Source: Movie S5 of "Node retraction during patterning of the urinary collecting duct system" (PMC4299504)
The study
The authors film embryonic mouse kidneys growing in organ culture over several days, to study how the branched tree of urinary collecting ducts, which develops from the ureteric bud, is shaped as it matures.

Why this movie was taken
Most of the detailed filming used a low-volume (Sebinger) culture. This movie shows a kidney in the conventional (Saxen) culture, on a filter, for comparison. The kidney is from an E11.5 Pax8Cre;YFP lox-stop mouse embryo; no drug treatment is described. Fluorescence (bright on black) marks both the developing collecting duct system and the developing nephrons. Single panel, 4x objective, inverted microscope, one image every 20 min. The printed clock runs from 2280 to 7800 min; what its zero refers to is not stated, though it is probably near the start of culture. Scale bar 250 µm. The caption links the movie to Fig. 4, but the methods and strain point to Fig. 5.

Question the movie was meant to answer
How does the layout of the collecting duct tree, including its branch points and the duct lengths between them, change over time in conventional culture?

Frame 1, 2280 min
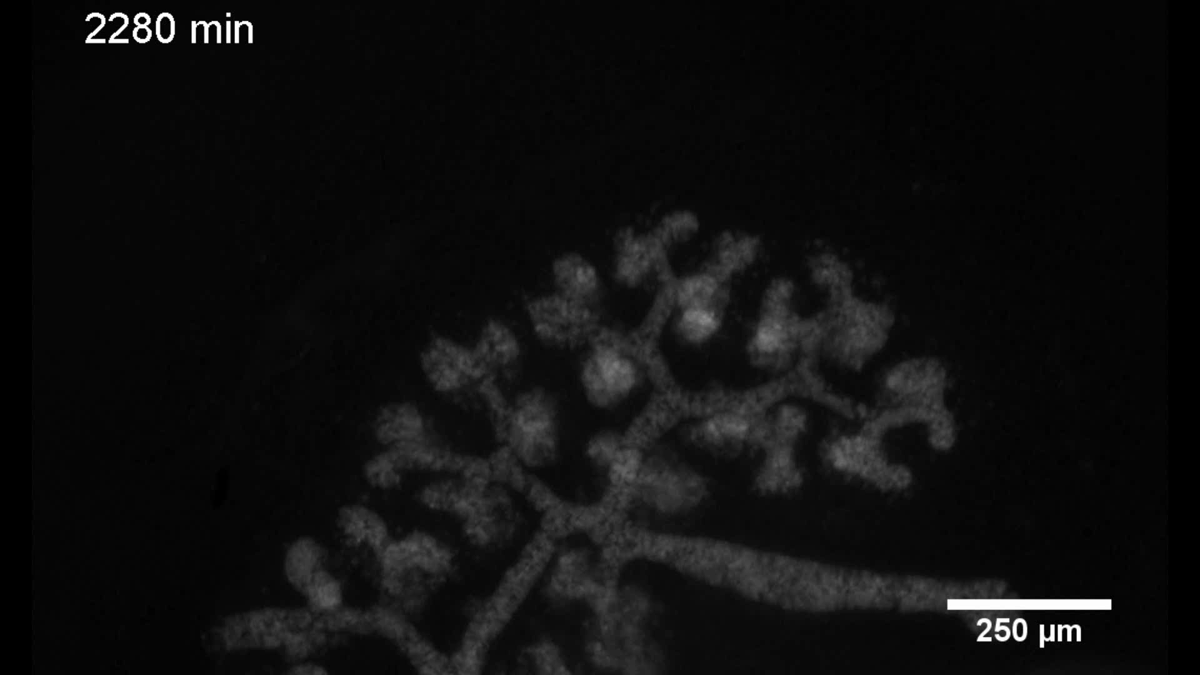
The kidney is building its urine-draining tree and its nephrons together. The ureteric bud epithelium branches repeatedly: mesenchyme around its tips supplies GDNF, which acts through Ret to drive tip growth and splitting, while Wnt9b from the bud induces neighbouring mesenchyme to condense into nephrons that later fuse with the tips. Pax8Cre switches YFP on permanently, so the signal marks lineage rather than current Pax8 expression; unrecombined mesenchyme and stroma stay dark.

By 2280 min the tree has passed through several rounds of branching. A thick, unbranched stalk, probably the ureter, joins narrower ducts that fork repeatedly toward an arc of swollen, often paired tips at the kidney's edge, where branching is presumably still active. Brighter rounded bodies tucked beside the ducts and behind the tips are probably early nephrons, such as renal vesicles; overlapping, densely packed labelled cells could account for their brightness. Scattered specks around the outer tips may be labelled mesenchymal cells.

Distinct internal branch points are separated by clear lengths of duct, many about 100–200 µm. The question is whether this layout stays fixed as tips add new branches, with ducts merely elongating, or whether older branch points shift and the ducts between them change length. One frame cannot tell.

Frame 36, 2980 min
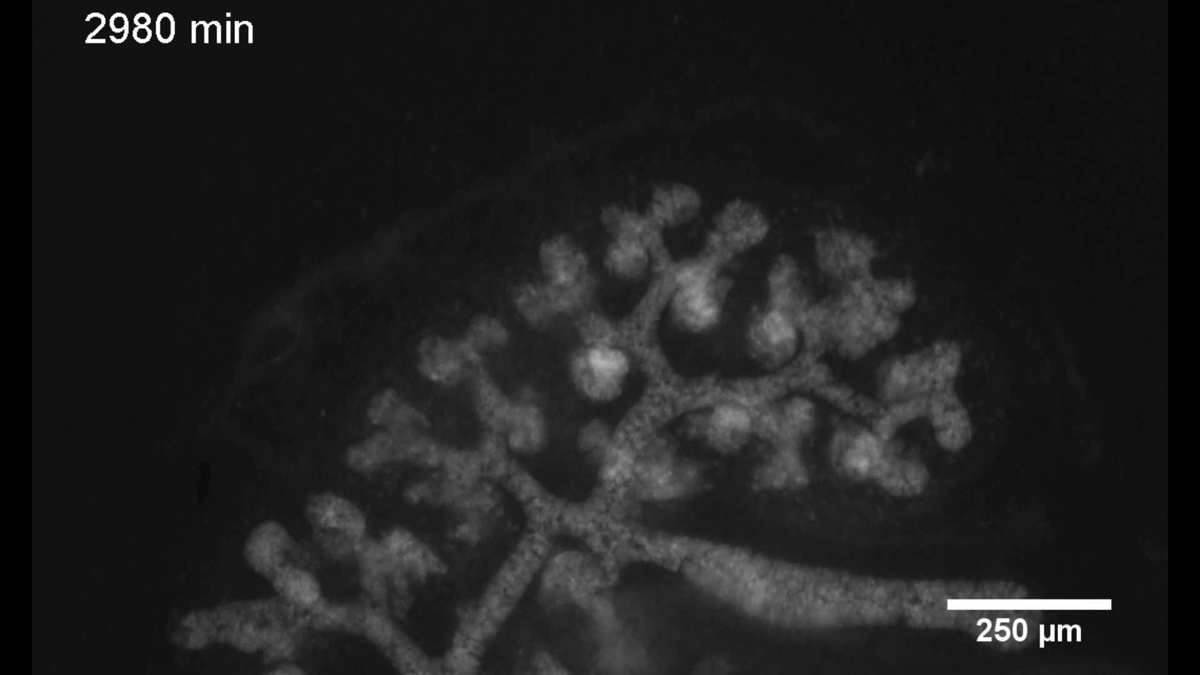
Over nearly 12 hours the kidney extends its tree mainly at the edge, while the inner framework stays almost in place. Peripheral tips advance roughly 40–60 µm along the top and lower flank, and several change shape, with lobes rounding or separating. This fits continued GDNF/Ret-driven proliferation and branching at the tips, though complete new forks are hard to confirm. The major internal branch points remain distinct and the ducts between them change little, so there is no clear sign yet of older nodes merging or ducts shortening.

Nephrons mature alongside: several bodies beside the ducts become rounder and more sharply bounded, including one beneath the outer branch nearest the ureter side. This probably reflects mesenchymal cells compacting and becoming epithelial. Their brightness alone is weak evidence, because the background brightens too.

The presumed ureter widens along its middle, leaving a narrower neck where it meets the tree. Proliferation, lumen expansion or flattening on the filter could explain this.

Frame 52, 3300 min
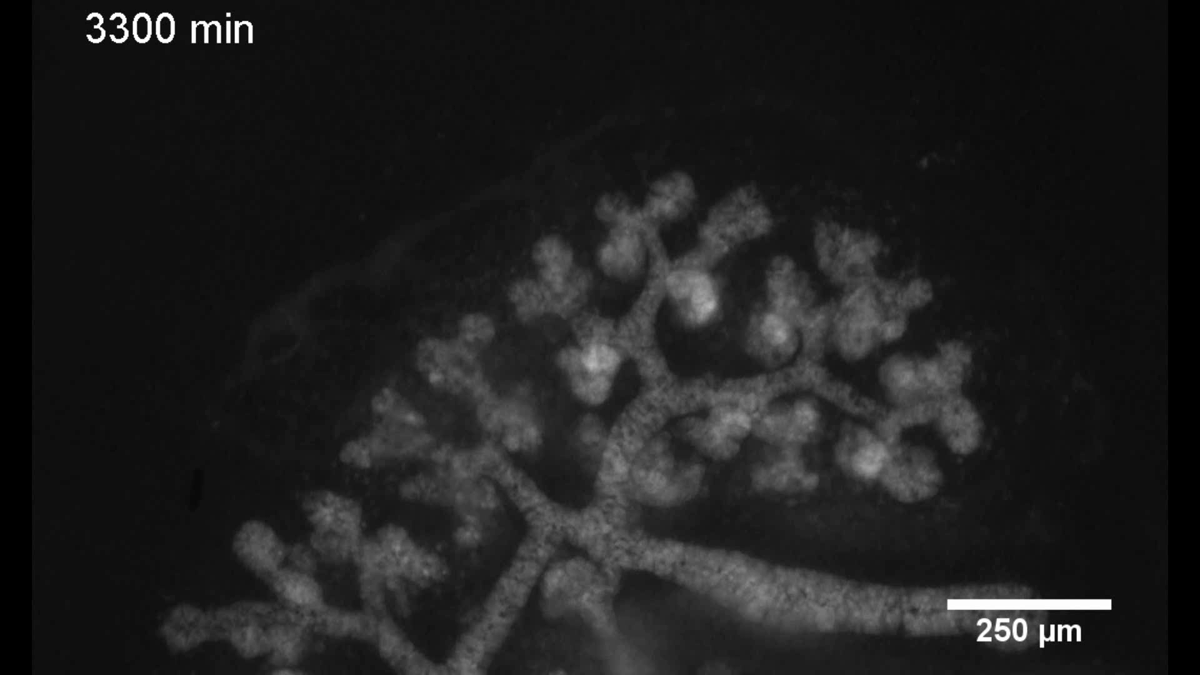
The kidney keeps growing at its edge while its nephrons begin to take shape. Over about five hours the outermost tips advance only some 15–20 µm, roughly the earlier pace. One tip near the top broadens into a blunt, wide end, and a bud on the ureter-side flank lengthens. Broadening often precedes splitting in ureteric tips, but no completed fork is clear here.

The nephron beside the inner trunk changes most: its rounded body gains a dimmer lobe below and becomes elongated. This could be a renal vesicle polarising toward a comma-shaped body, though a shift in focus or overlap with a neighbour could contribute. Under the same trunk, a blurred mass becomes a rounder body, more distinct from the duct.

The main internal nodes and the ducts between them show no clear shortening or merging. The presumed ureter's neck is less pinched, blending more smoothly into its wider middle, so that constriction was not a fixed feature.

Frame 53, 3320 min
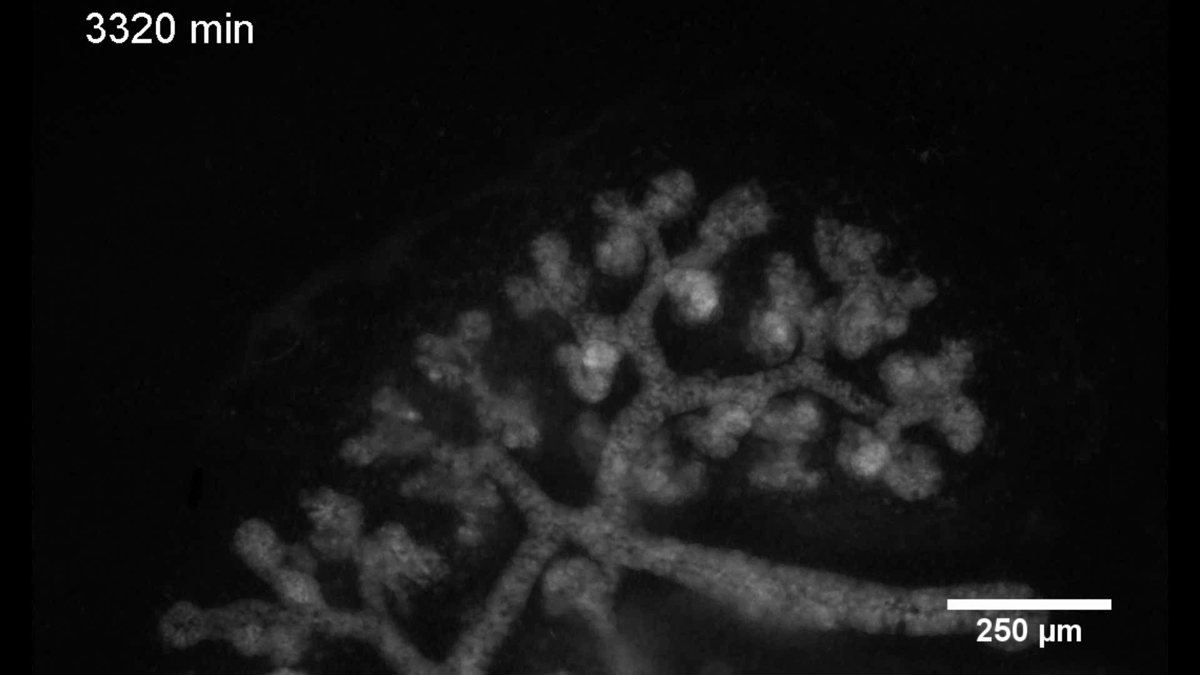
The kidney shows no clear change in architecture over these 20 minutes, as expected for growth this slow. At their recent pace of roughly 3–4 µm per hour, the tips would advance only about a micrometre. The internal branch points and the ducts between them stay in place, so tree remodelling, if it occurs, must be judged over many hours.

The labelled epithelium and the unlabelled tissue around it darken by about the same amount, as a drop in stray background light would produce; fading YFP would dim the labelled cells alone. The cells' fine texture softens slightly in the presumed ureter and trunk but sharpens in the side duct, so the plane of focus has probably tilted a little.

The nephron beside the inner trunk keeps its elongated, two-lobed form despite the altered focus. This modestly favours a real change in shape, consistent with a vesicle becoming comma-shaped, though overlapping neighbours remain possible. The body beneath the side duct stands out more sharply from it, but so quick a change is probably optical rather than new epithelial organisation.

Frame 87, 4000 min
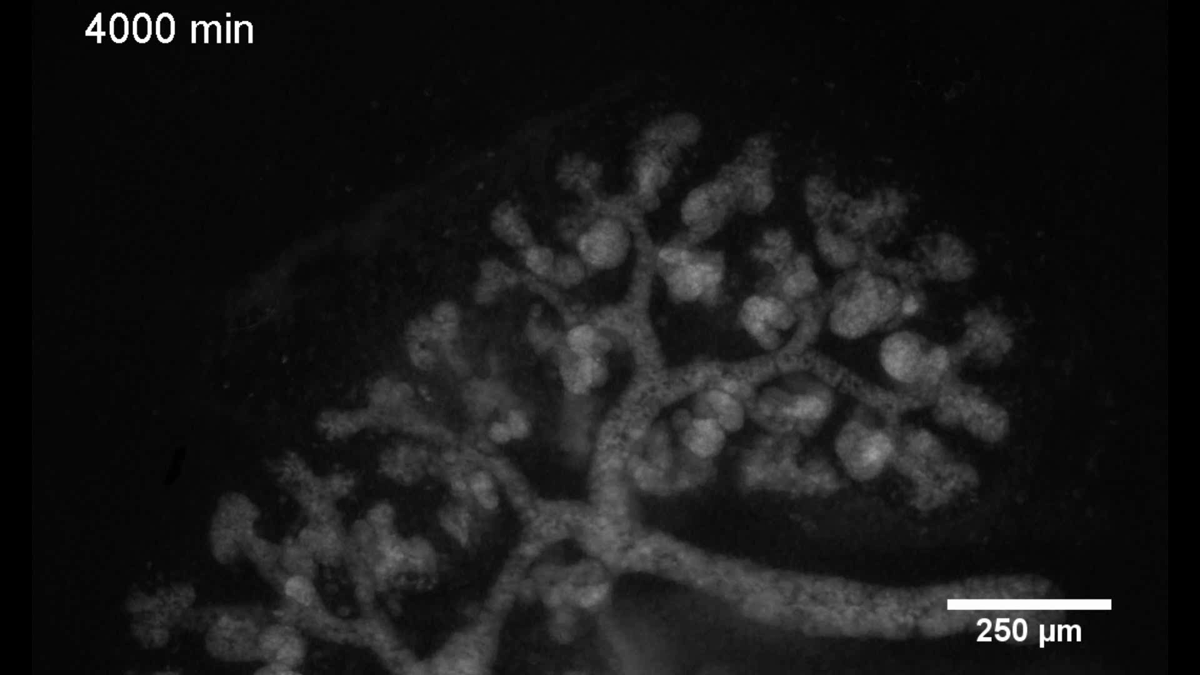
The kidney shifts from mainly enlarging its tips to drawing out the stalks behind them, while its nephrons take on folded shapes. Over about 11 hours, leading tips advance roughly 40–90 µm, fastest along the top. On the flank away from the ureter, swollen outer branches become narrow ducts ending in small lobes. Proliferation plus cell rearrangement could lengthen and thin them, but this magnification cannot distinguish these processes.

Nephron morphogenesis is now clearer. The body above the side duct gradually acquires a dark cleft, and one beneath it becomes an oval with a curved gap around a brighter band. Both fit renal vesicles folding toward comma- or S-shaped stages. Near the outer branches, other bodies enlarge or gain smooth outlines, consistent with epithelial organisation.

The main inner branch points remain separate, without convincing shortening between them. So far, new length appears mostly in peripheral ducts, although overlapping nephrons hide some younger forks.

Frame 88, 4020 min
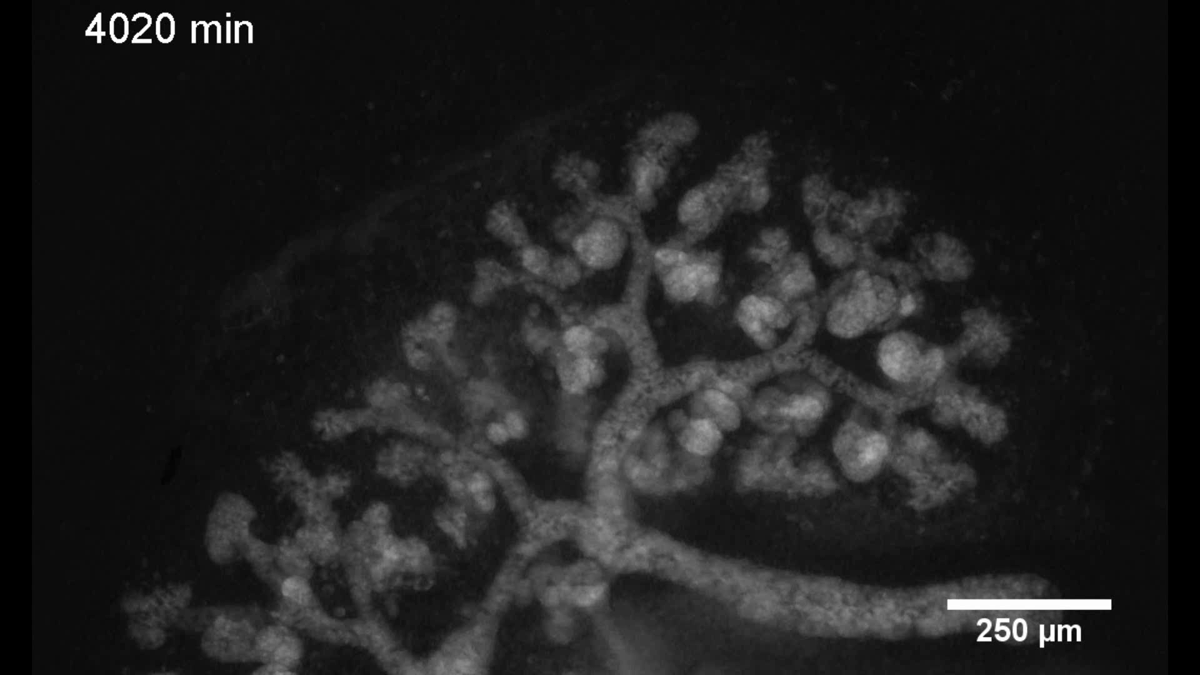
The kidney keeps the same branching pattern over these 20 minutes, as expected when tip growth and nephron folding take hours. The outer tips and many nearby nephrons move together a few micrometres away from the ureter side, so the tips on that side move slightly inward. Such a coherent shift suggests that the tissue, or the culture under the objective, moved slightly; tip growth would push outward on both flanks. The main inner forks stay distinct, and the ducts between them show no measurable shortening.

The nephrons hold their new shapes: the cleft in the body above the side duct and the curved gap in the oval body beneath it both persist. This modestly supports real epithelial folding toward comma- or S-shaped stages, although overlap could still contribute. YFP-labelled cells and the surrounding tissue brighten together, so the rise probably reflects illumination or exposure rather than new recombination.

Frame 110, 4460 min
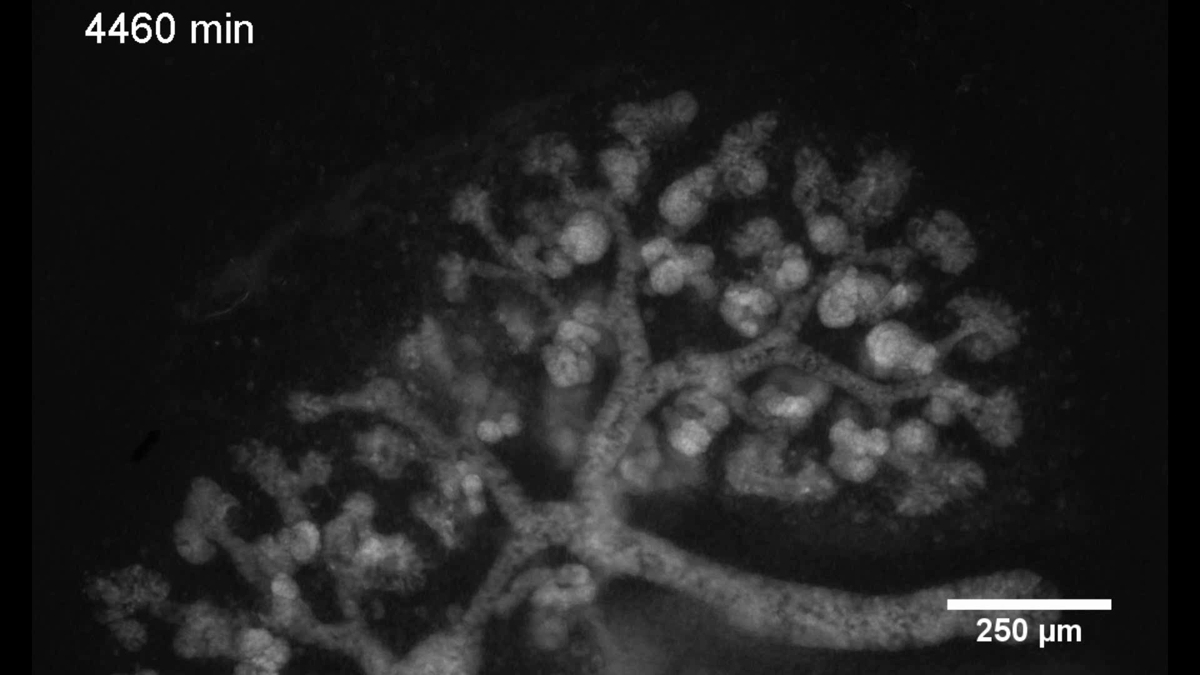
The kidney keeps building nephrons behind its tips while the outer ducts draw out further. The uppermost tip spreads sideways into a T shape over about seven hours, consistent with a bifurcation under way. Tips on the flank away from the ureter move some 35–55 µm, though roughly 15–20 µm is a drift shared with the trunk. On the ureter side, a tip broadens into a fan beyond an increasingly narrow stalk, so tip and stalk cells probably now behave differently.

Nephron bodies gradually subdivide. The bulky one below the ureter-side duct becomes a cluster of lobes beside a separate round body, and the large oval above the side duct becomes more lobed. New smooth, round bodies appear behind peripheral tips. This fits successive vesicle formation and folding, although overlap and sharper focus could contribute.

The main inner forks remain separate, with no measurable shortening between them. The presumed ureter thickens slightly.

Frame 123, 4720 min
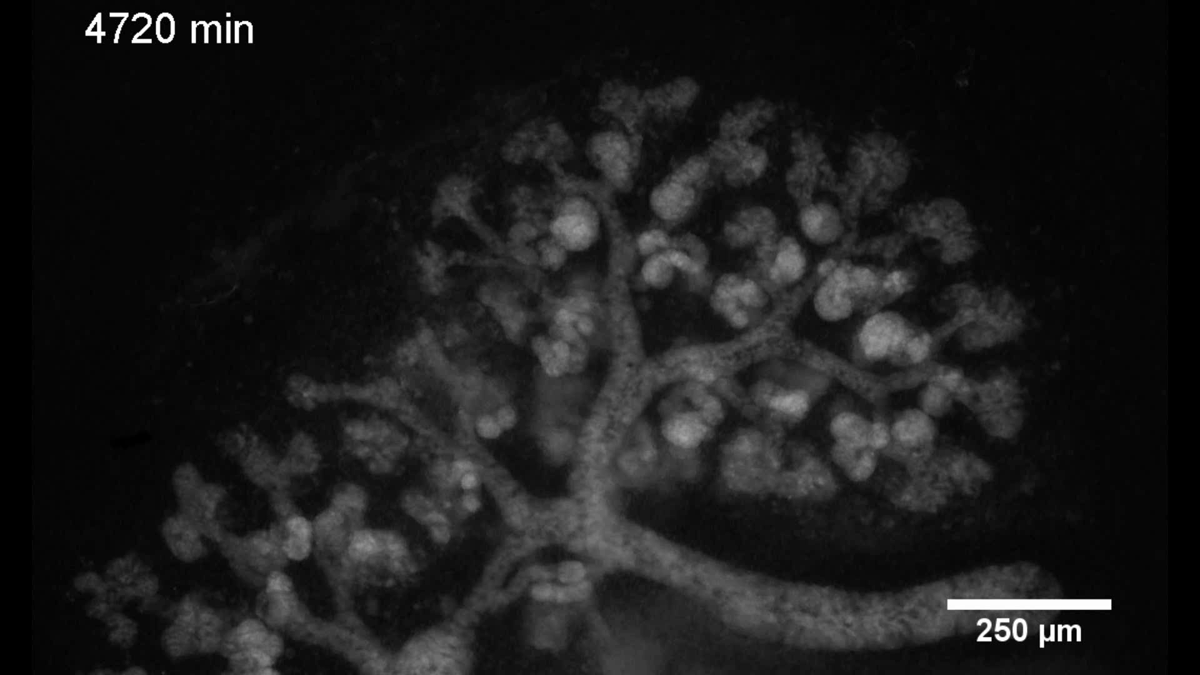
The kidney completes early forks at some tips while its nephrons keep folding. Over about four hours, the uppermost tip's sideways T resolves into two rounded lobes on a shared stalk, supporting the earlier reading of bifurcation. A tip on the ureter-side shoulder also becomes hooked and two-lobed. Small tips on the opposite flank spread out and extend some 15–25 µm beyond a shared drift of roughly 10 µm, so their stalks probably lengthen as tip cells proliferate.

The clearest nephron change is just beside the upper trunk, where a cluster of lobes gradually develops a curved band around a dark gap. This fits a vesicle bending toward a comma- or S-shaped body, probably through local changes in epithelial cell shape, although overlapping neighbours could mimic it. The folded body beneath the side duct keeps its gap.

The main inner forks stay separate, and the trunk segment between them keeps its length within measurement error. Remodelling is still not evident there, while the periphery continues to branch.

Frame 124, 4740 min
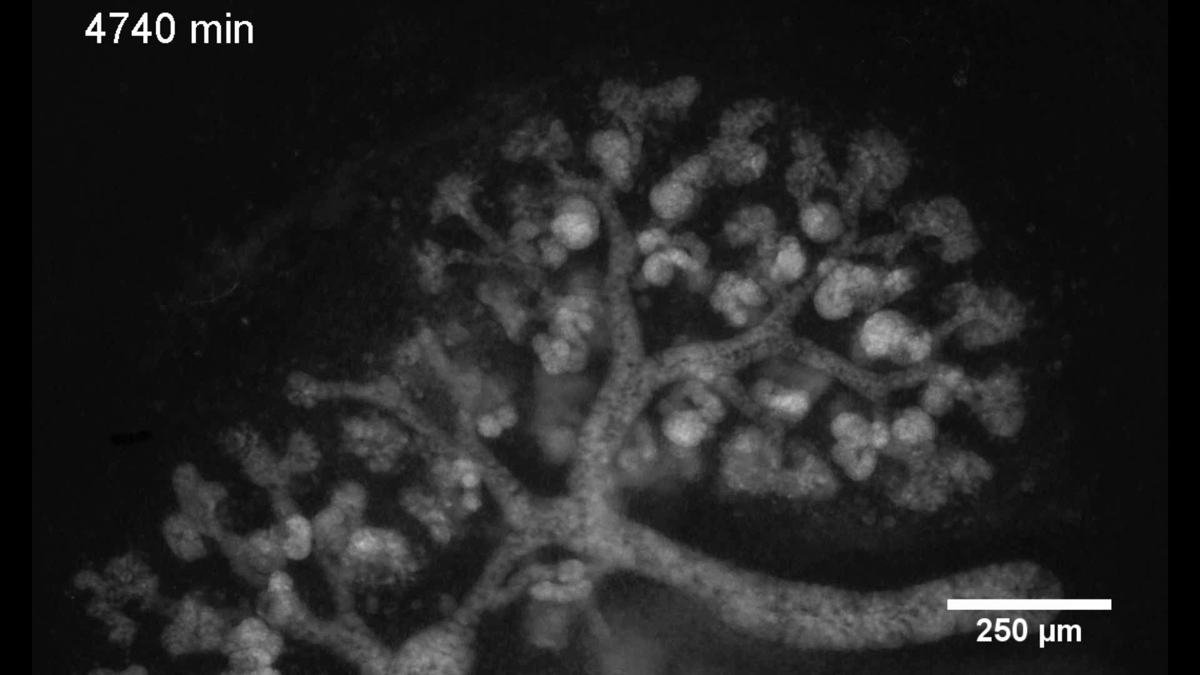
The kidney makes no measurable change to its tree or nephrons in these 20 minutes, which fits growth and folding that take hours. At the few micrometres per hour seen earlier, a tip would advance only about 1–2 µm. The two-lobed uppermost tip and the hooked tip on the ureter-side shoulder keep their forms, so these recent forks are not passing effects of focus. The inner branch points also stay in place, with no shortening of the ducts between them.

The nephrons hold their folds too: the curved band beside the upper trunk and the gap in the body beneath the side duct both persist. This favours stable epithelial bends, although overlapping neighbours would look just as steady.

Labelled epithelium and the unlabelled tissue around it brighten together, so the rise probably reflects illumination or exposure rather than newly recombined, YFP-expressing cells.

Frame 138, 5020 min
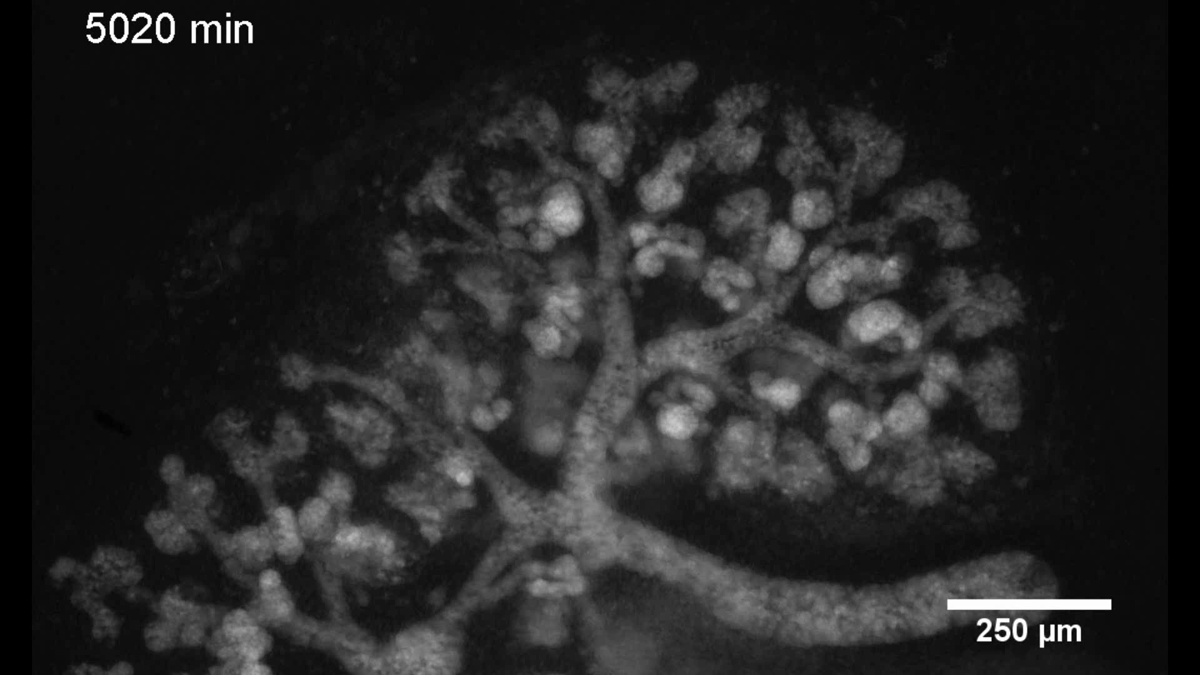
The kidney keeps growing outward while its nephrons fold further, and its inner framework still holds. Over nearly five hours, tips on the flank away from the ureter advance roughly 20–25 µm, of which about 10–15 µm is a wavering shift shared with neighbouring tissue. True tip growth is therefore slow. Below the ureter-side duct, a pair of swollen lobes becomes more clearly separated, and the nearby flank tip grows blockier, consistent with continued tip proliferation.

The clearest nephron change is in the bright body above the outer part of that duct: it flattens into an oval with a dark gap and a thin curved limb beneath. This fits a vesicle bending toward a comma- or S-shape, though overlap could mimic it.

A broken dark line becomes clearer along the middle of the side duct, probably a narrow lumen coming into focus, though unlabelled cells are possible. The main inner forks remain separate, without measurable shortening between them.

